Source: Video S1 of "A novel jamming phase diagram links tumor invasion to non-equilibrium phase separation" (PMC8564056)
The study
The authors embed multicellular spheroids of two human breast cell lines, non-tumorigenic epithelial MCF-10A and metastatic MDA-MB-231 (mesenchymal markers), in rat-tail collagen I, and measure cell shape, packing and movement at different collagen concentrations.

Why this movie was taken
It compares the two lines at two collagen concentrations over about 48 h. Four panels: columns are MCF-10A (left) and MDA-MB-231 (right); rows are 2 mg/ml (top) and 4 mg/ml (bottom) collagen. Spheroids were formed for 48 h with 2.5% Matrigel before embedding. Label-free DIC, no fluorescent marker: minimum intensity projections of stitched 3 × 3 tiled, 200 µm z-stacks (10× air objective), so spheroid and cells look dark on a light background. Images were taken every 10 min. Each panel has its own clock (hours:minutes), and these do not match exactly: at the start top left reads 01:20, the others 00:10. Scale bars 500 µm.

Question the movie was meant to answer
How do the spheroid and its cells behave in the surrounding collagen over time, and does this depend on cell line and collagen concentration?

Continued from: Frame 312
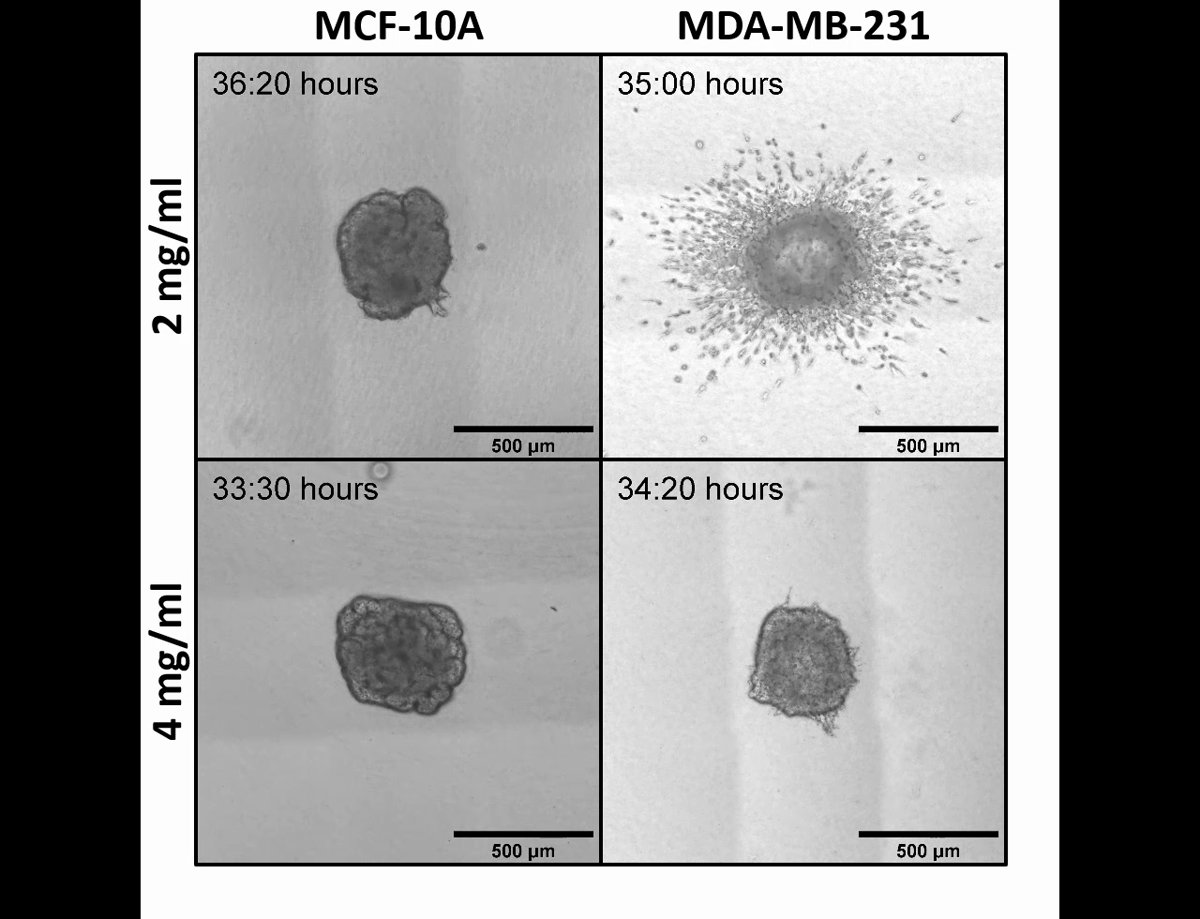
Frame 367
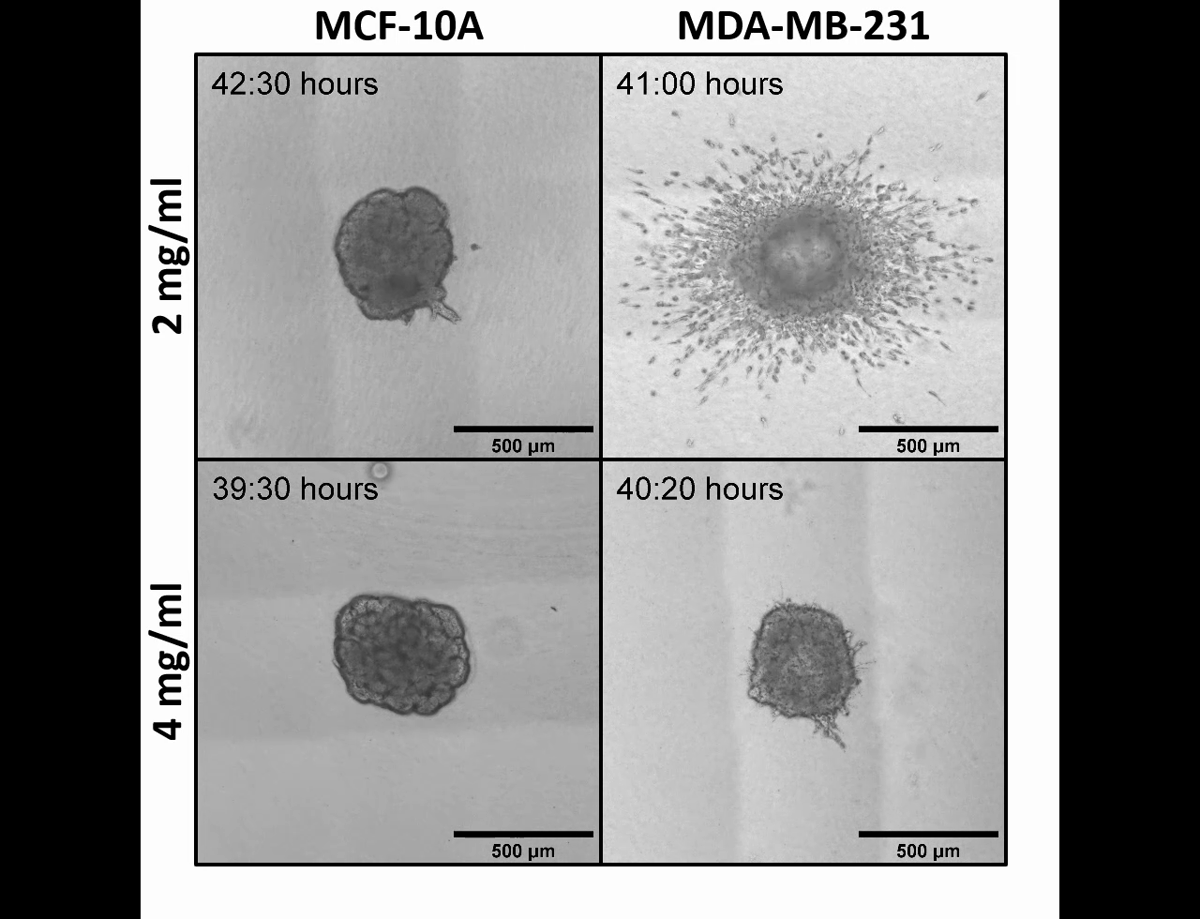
The MDA-MB-231 cells in 2 mg/ml collagen keep dispersing singly, reaching about 350–400 µm from the rim on the two widest sides but less elsewhere. More cells at the front are now stretched radially, so much of the earlier rounding was probably temporary rather than death. Cells increasingly lie in loose radial files, perhaps reusing tracks that predecessors opened or aligned by traction, though fibres are unresolved.

In 4 mg/ml the same line now builds a stout, branched outgrowth at one corner, growing from roughly 80 to 145 µm in 6 h. Its thickness suggests that cell bodies are entering the gel, but it stays attached. Elsewhere a small, cell-sized body lies some 10–20 µm off the rim from about 35:10 to 38:40, sends a thin process outward, then settles back against the mass: separation, if real, is brief. Finer processes multiply.

The isolated MCF-10A body in 2 mg/ml drifts about 35 µm back toward the rim by 40:40, then some 10 µm outward again as a short point forms on its outer side, so it is not yet migrating away; gel recoil or a hidden tether could explain the drift. The attached protrusion lengthens by some 40–50 µm. The 4 mg/ml MCF-10A spheroid widens by about 20 µm and stays cohesive.

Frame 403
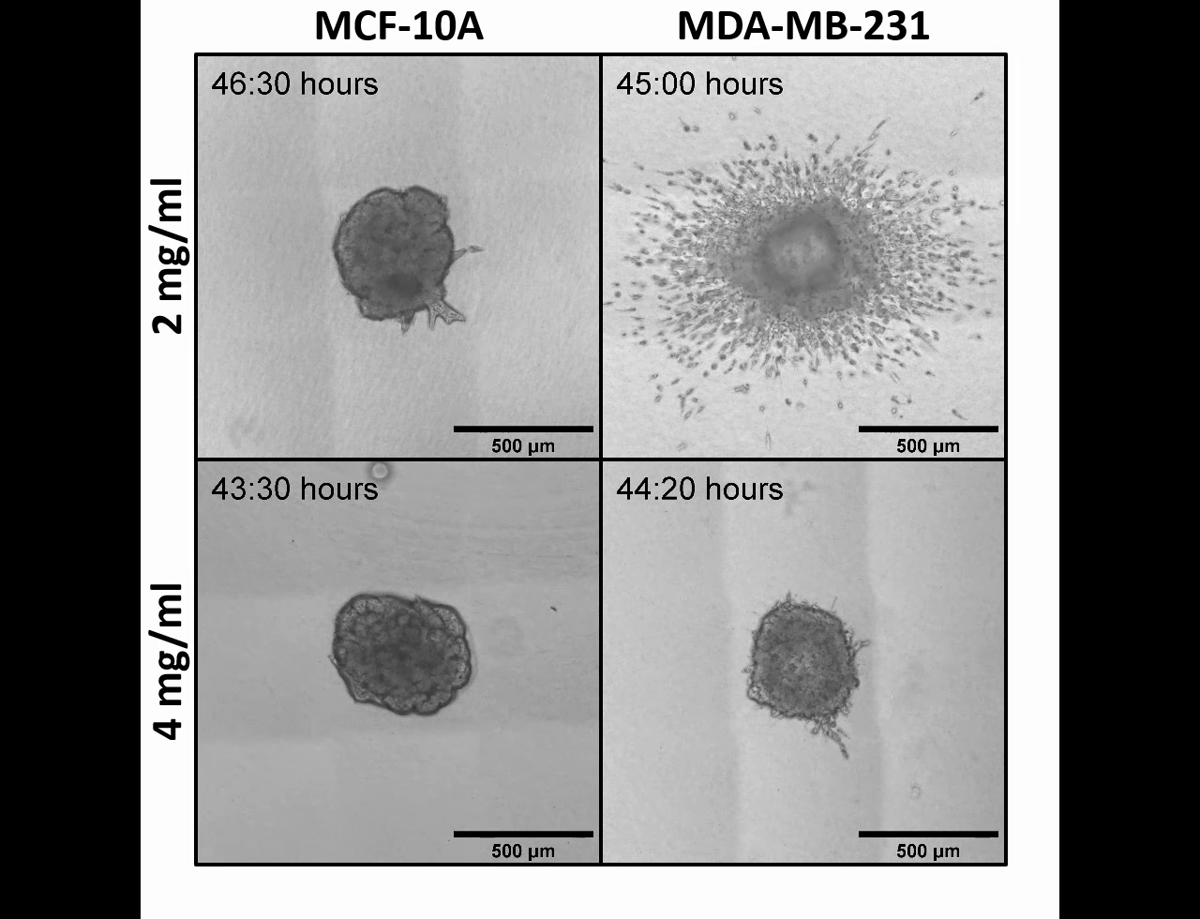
The MCF-10A spheroid in 2 mg/ml collagen sends out a second protrusion along the path to the isolated body. It begins as a small bump on the rim, lengthens mainly after 44:50, and by 46:30 spans the roughly 70 µm gap to meet the body. The body itself has stretched along the same line and moved about 20 µm outward. The growth runs outward from the mass, so the isolated cell is not crawling back. Rim cells are probably following collagen aligned or opened by the first cell, or an unresolved tether. Nearby, the attached outgrowth broadens and forks into several prongs, and another lengthens beside it. This looks like strand-like invasion with junctions kept, so cohesion here favours joined entry over dispersal.

The MDA-MB-231 cells in 2 mg/ml keep dispersing singly, some now reaching the panel edge. In 4 mg/ml their outgrowth extends about 35 µm and looks beaded, suggesting cells in file, but none clearly detaches; some finer processes elsewhere retract. The 4 mg/ml MCF-10A spheroid stays cohesive and puts out its first clear, short, thin process at one margin.

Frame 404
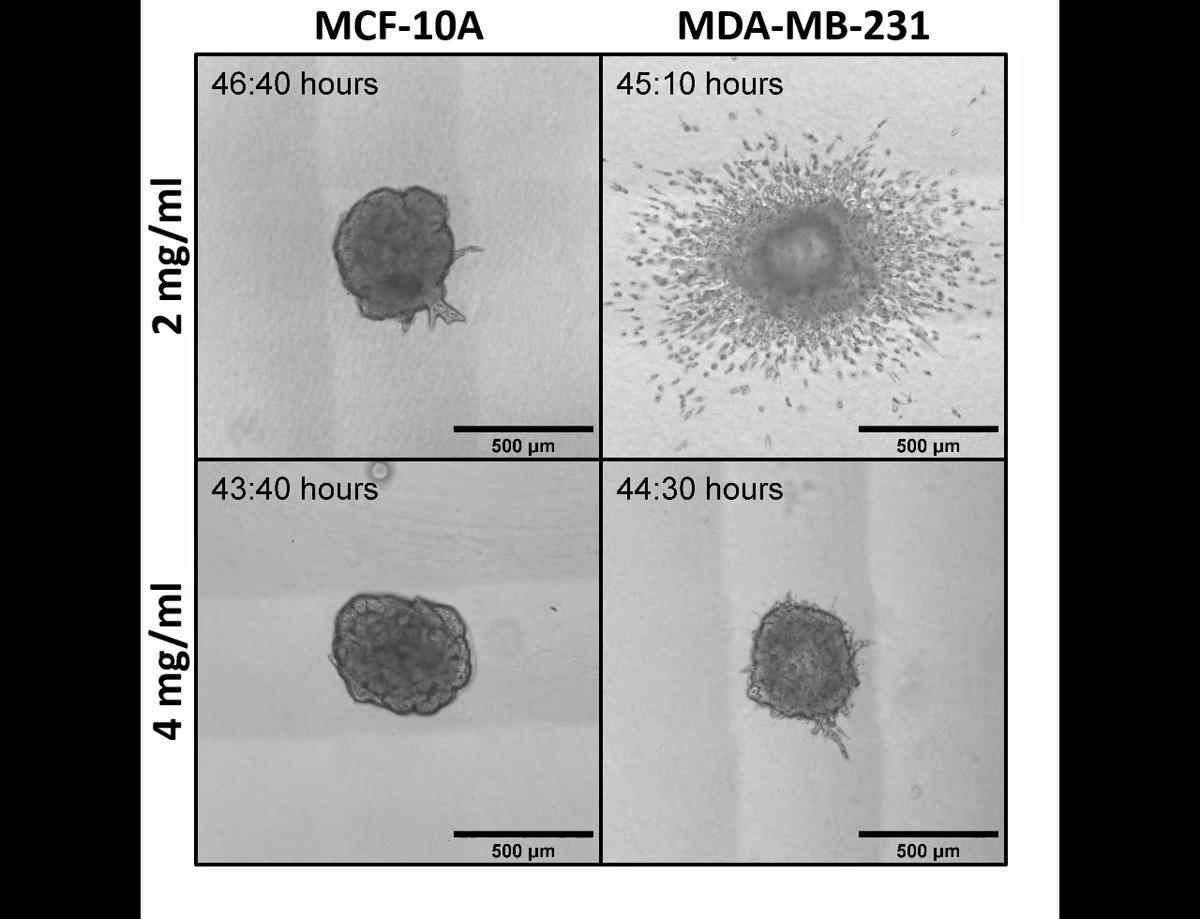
The four spheroids keep their separate behaviours, and none takes a clear new step in these 10 min. The MCF-10A protrusion in 2 mg/ml collagen still meets the formerly isolated body, and the join now looks more continuous. This supports real contact rather than a chance overlap, although a projection through depth cannot show whether a junction has formed. The forked outgrowth nearby keeps its prongs and broad base, as expected if its cells advance joined together.

The MDA-MB-231 cells in 2 mg/ml stay dispersed as individuals, with shifts of only a few micrometres for most. In 4 mg/ml their beaded outgrowth holds its length and remains attached, so dense collagen still probably limits passage more than grip.

The MCF-10A spheroid in 4 mg/ml keeps its outline and lobes. One short, thin process persists at its margin, so these cells can also probe dense collagen, but no cell body follows it.

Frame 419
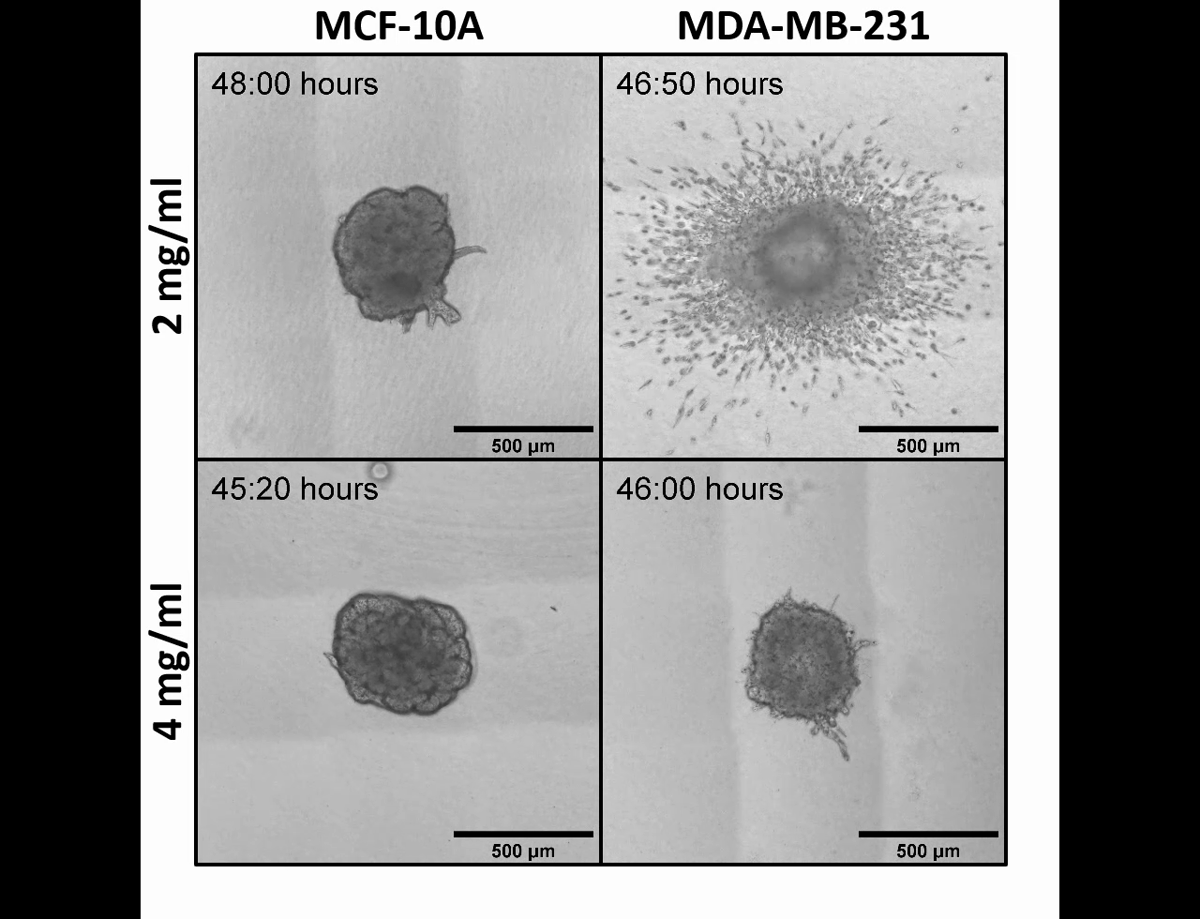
The MCF-10A cells in 2 mg/ml collagen consolidate their joined protrusions. The one reaching the formerly isolated body becomes a thicker, continuous, tapering strand about 110–120 µm long, gaining perhaps 10 µm at its tip. Cytoplasm or a following cell has probably moved into it, so the apparent escape ends as attached outgrowth. The forked outgrowth nearby shortens and blunts its prongs but keeps a broad base, suggesting that its cells retract some protrusions while staying connected.

The MDA-MB-231 cells in 2 mg/ml keep migrating singly: several outer cells stretch radially, but the dense zone hardly widens in 1 h 40 min. In 4 mg/ml their beaded outgrowth holds its length, while a second one on the neighbouring flank, broad enough to hold a cell body, lengthens by about 20 µm to roughly 100 µm. Neither clearly releases a cell by 46:00.

The 4 mg/ml MCF-10A spheroid stays cohesive, with its marginal process slightly thicker. Overall, dense collagen strongly restrains MDA-MB-231 dispersal, whereas MCF-10A cells remain largely packed at both concentrations, with one spheroid shown per condition.

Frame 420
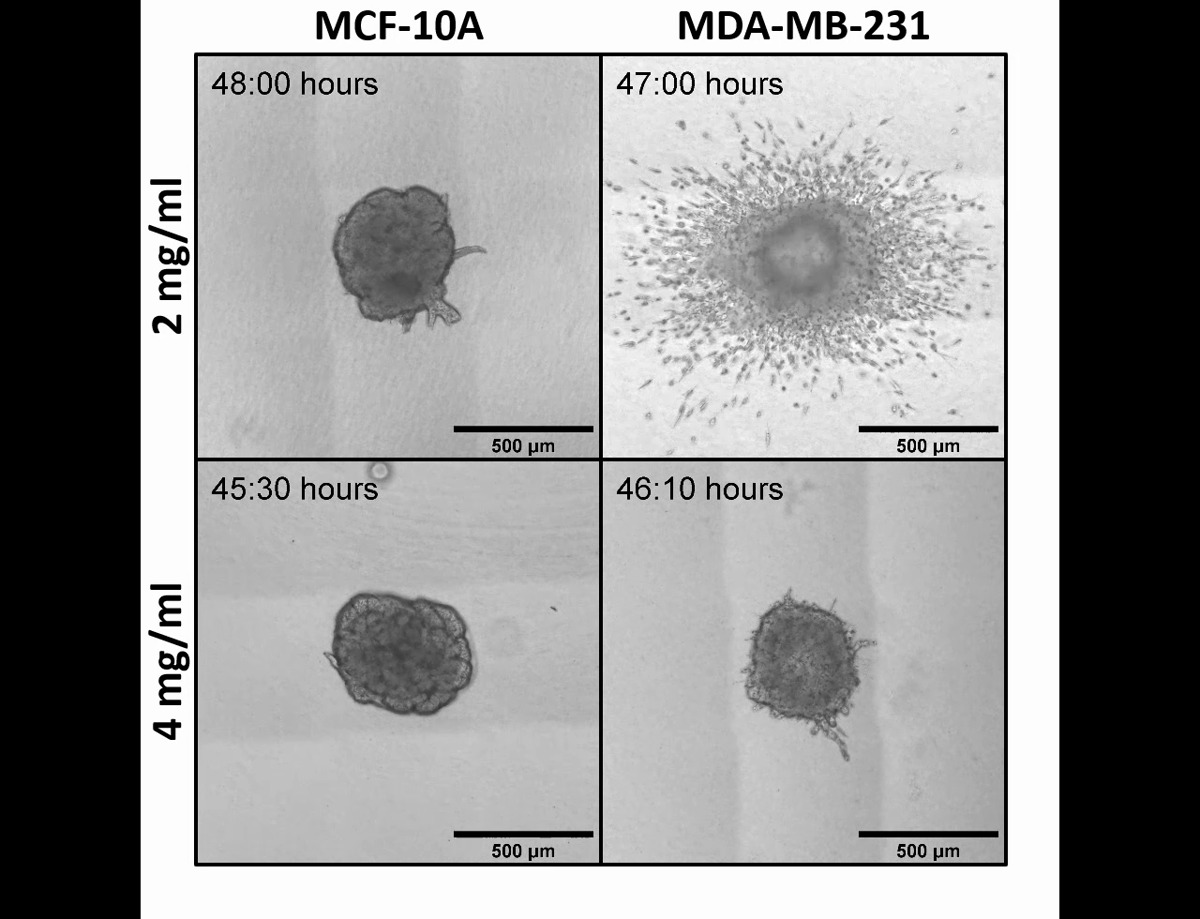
The MDA-MB-231 cells in 2 mg/ml collagen stay dispersed as individuals, and in these 10 min most stay within a few micrometres of where they were. The stretched cells along the outer edge keep their radial orientation, and the rounded ones among them hold their places. That fits slow, intermittent traction through the pores, but one frame cannot tell a paused cell from one creeping forward. The panel has brightened, so its paler core and sharper-looking cells do not show that cells are leaving the core.

In 4 mg/ml the same line keeps its beaded outgrowth at full length and still attached at 46:10. Its cells therefore remain anchored in dense collagen without any clear release.

The MCF-10A spheroid in 4 mg/ml holds its lobed border and short marginal process at 45:30. The 2 mg/ml MCF-10A clock still reads 48:00, so its unchanged strand and forked outgrowth add no evidence that they are stable.

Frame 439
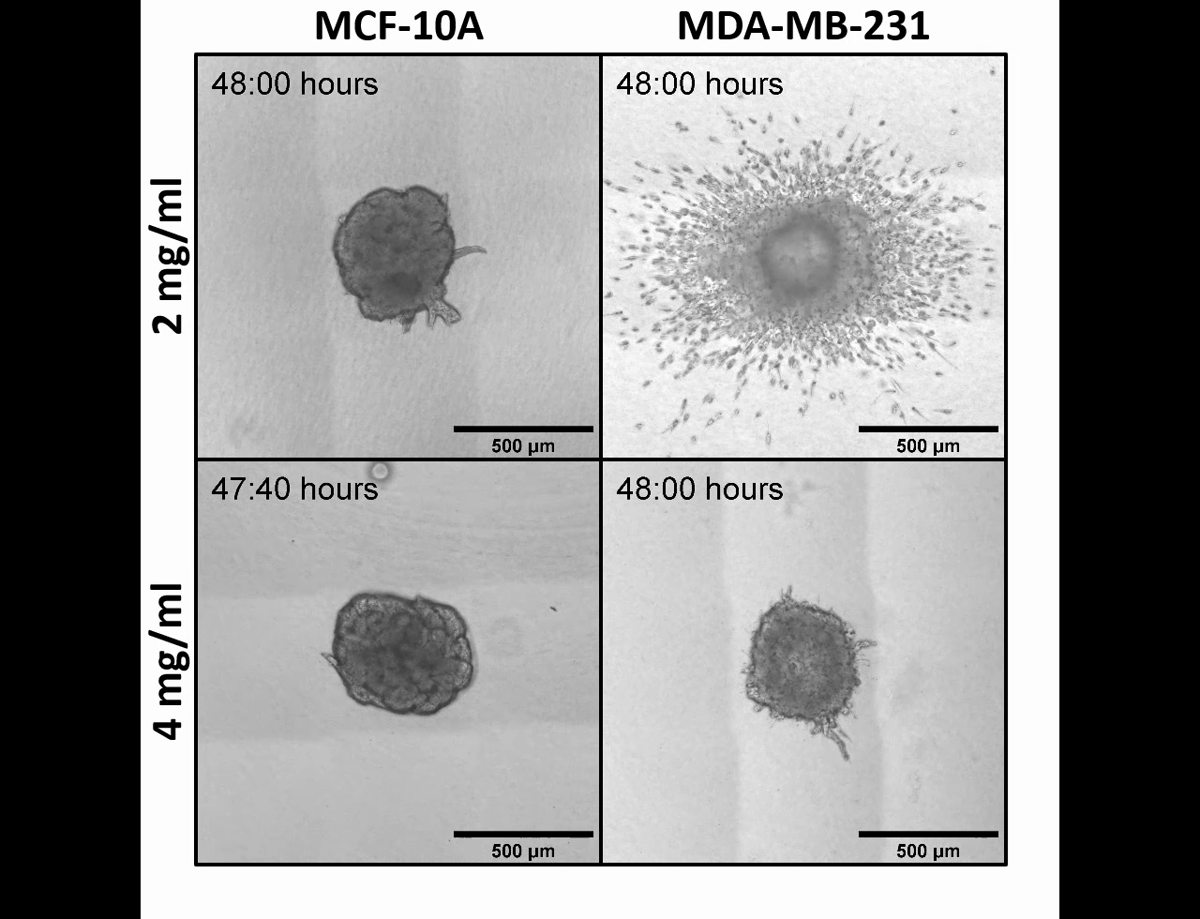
The MDA-MB-231 cells in 4 mg/ml collagen end the record still testing the gel without a clear release. Between 46:10 and 48:00 one thin rim process disappears, probably by retraction, and finer ones persist or appear along the neighbouring side. The stout corner outgrowth keeps its reach but becomes less beaded, so its cells are probably changing shape or shifting along it while its tip stalls. At the same 48:00 clock time, their 2 mg/ml counterparts remain dispersed as individuals. A few outer cells stretch or shift outward, but the front barely widens in an hour.

The MCF-10A spheroid in 4 mg/ml stays cohesive through 47:40, with the dark outlines inside it slightly rearranged. Its cells may be shifting within a kept border, though focus could contribute. The 2 mg/ml MCF-10A clock has stopped.

Denser collagen therefore restrains MDA-MB-231 escape far more than probing, while MCF-10A cells stay mostly joined at both concentrations. Pore size and stiffness change together here, so this movie cannot say which dominates.

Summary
Each spheroid sets cell–cell cohesion against traction on collagen, while gel pores limit passage. All four started compact, about 320–370 µm across. Times are each panel's own clock.

MDA-MB-231 cells in 2 mg/ml extended processes by 2–3 h, released a first single cell by about 06:50, were dispersing in numbers by 11:30, and had most of their zone about 350–400 µm out on the widest sides by 41:00. They advanced in stops and starts; one leader averaged near 55 µm/h for 5 h, then about 16 µm/h. By 41:00 the core's sharp border had become diffuse. In 4 mg/ml the same line stayed packed at 10:50, sent out and retracted longer processes from about 14 h, and built a corner outgrowth about 145 µm long by 40:20 and a flank outgrowth near 100 µm by 46:00. One cell-sized body lay just off the rim from about 35:10 to 38:40 and then rejoined; no cell clearly escaped by 48:00. Smaller pores probably restrained nuclei and cell bodies more than protrusions.

MCF-10A cells, probably joined by E-cadherin, stayed cohesive while both spheroids broadened gradually. In 2 mg/ml a cell seemed to detach twice (23:20, 36:00) but ended joined to the mass, and attached strands formed late, one about 110–120 µm long at 48:00; in 4 mg/ml only a short marginal process appeared.

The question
The movie answers this partly. Behaviour clearly differs between these spheroids: MDA-MB-231 cells disperse singly in 2 mg/ml (11:30, 23:20, 41:00) but remain attached in 4 mg/ml (10:50, 22:40, 40:20, 48:00). MCF-10A spheroids stay largely packed at both concentrations, with local strands only in 2 mg/ml (42:30, 48:00). Collagen concentration therefore matters most for the metastatic line here. With one spheroid per condition, the movie cannot show reproducibility. It also cannot separate pore size from stiffness, and depth projection hides cell shape, packing and movement inside the mass. Confinement alone may not be the whole story: in other work, MDA-MB-231 cells embedded in collagen moved slowest at 2–2.5 mg/ml and faster again at 4–6 mg/ml (PMC4589685), so release from the spheroid could be the restrained step. Unequal clocks do not explain such large differences.

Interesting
1. Dense collagen may shift MDA-MB-231 cells from single escape to entry in file. Two outgrowths thickened, the corner one looking beaded, yet stayed attached (40:20–48:00). Confidence is moderate for the outgrowths and low for cells in file. Nuclear and membrane labels, with protease inhibition or changed pore size, would test this.

2. An MCF-10A strand grew along the path to an apparently isolated body and met it at 46:30. Rim cells may follow fibres aligned by that cell, or a hidden tether. The meeting is fairly sure, the mechanism is not. Mosaic membrane labels with collagen reflection imaging would separate these.

3. All three spheroids that stayed packed, MCF-10A at both concentrations and MDA-MB-231 in 4 mg/ml, grew to about 1.75–2 times their projected area. Broadening is therefore not special to the epithelial line, and the dense gel that held MDA-MB-231 cells back did not stop the mass expanding. Rounded rim cells in both 4 mg/ml spheroids became part of smoother borders. This could combine growth, flattening and surface-tension-like rearrangement. Confidence is high for the area change, low for the cause. Volume imaging, EdU labelling and actomyosin inhibition would help.

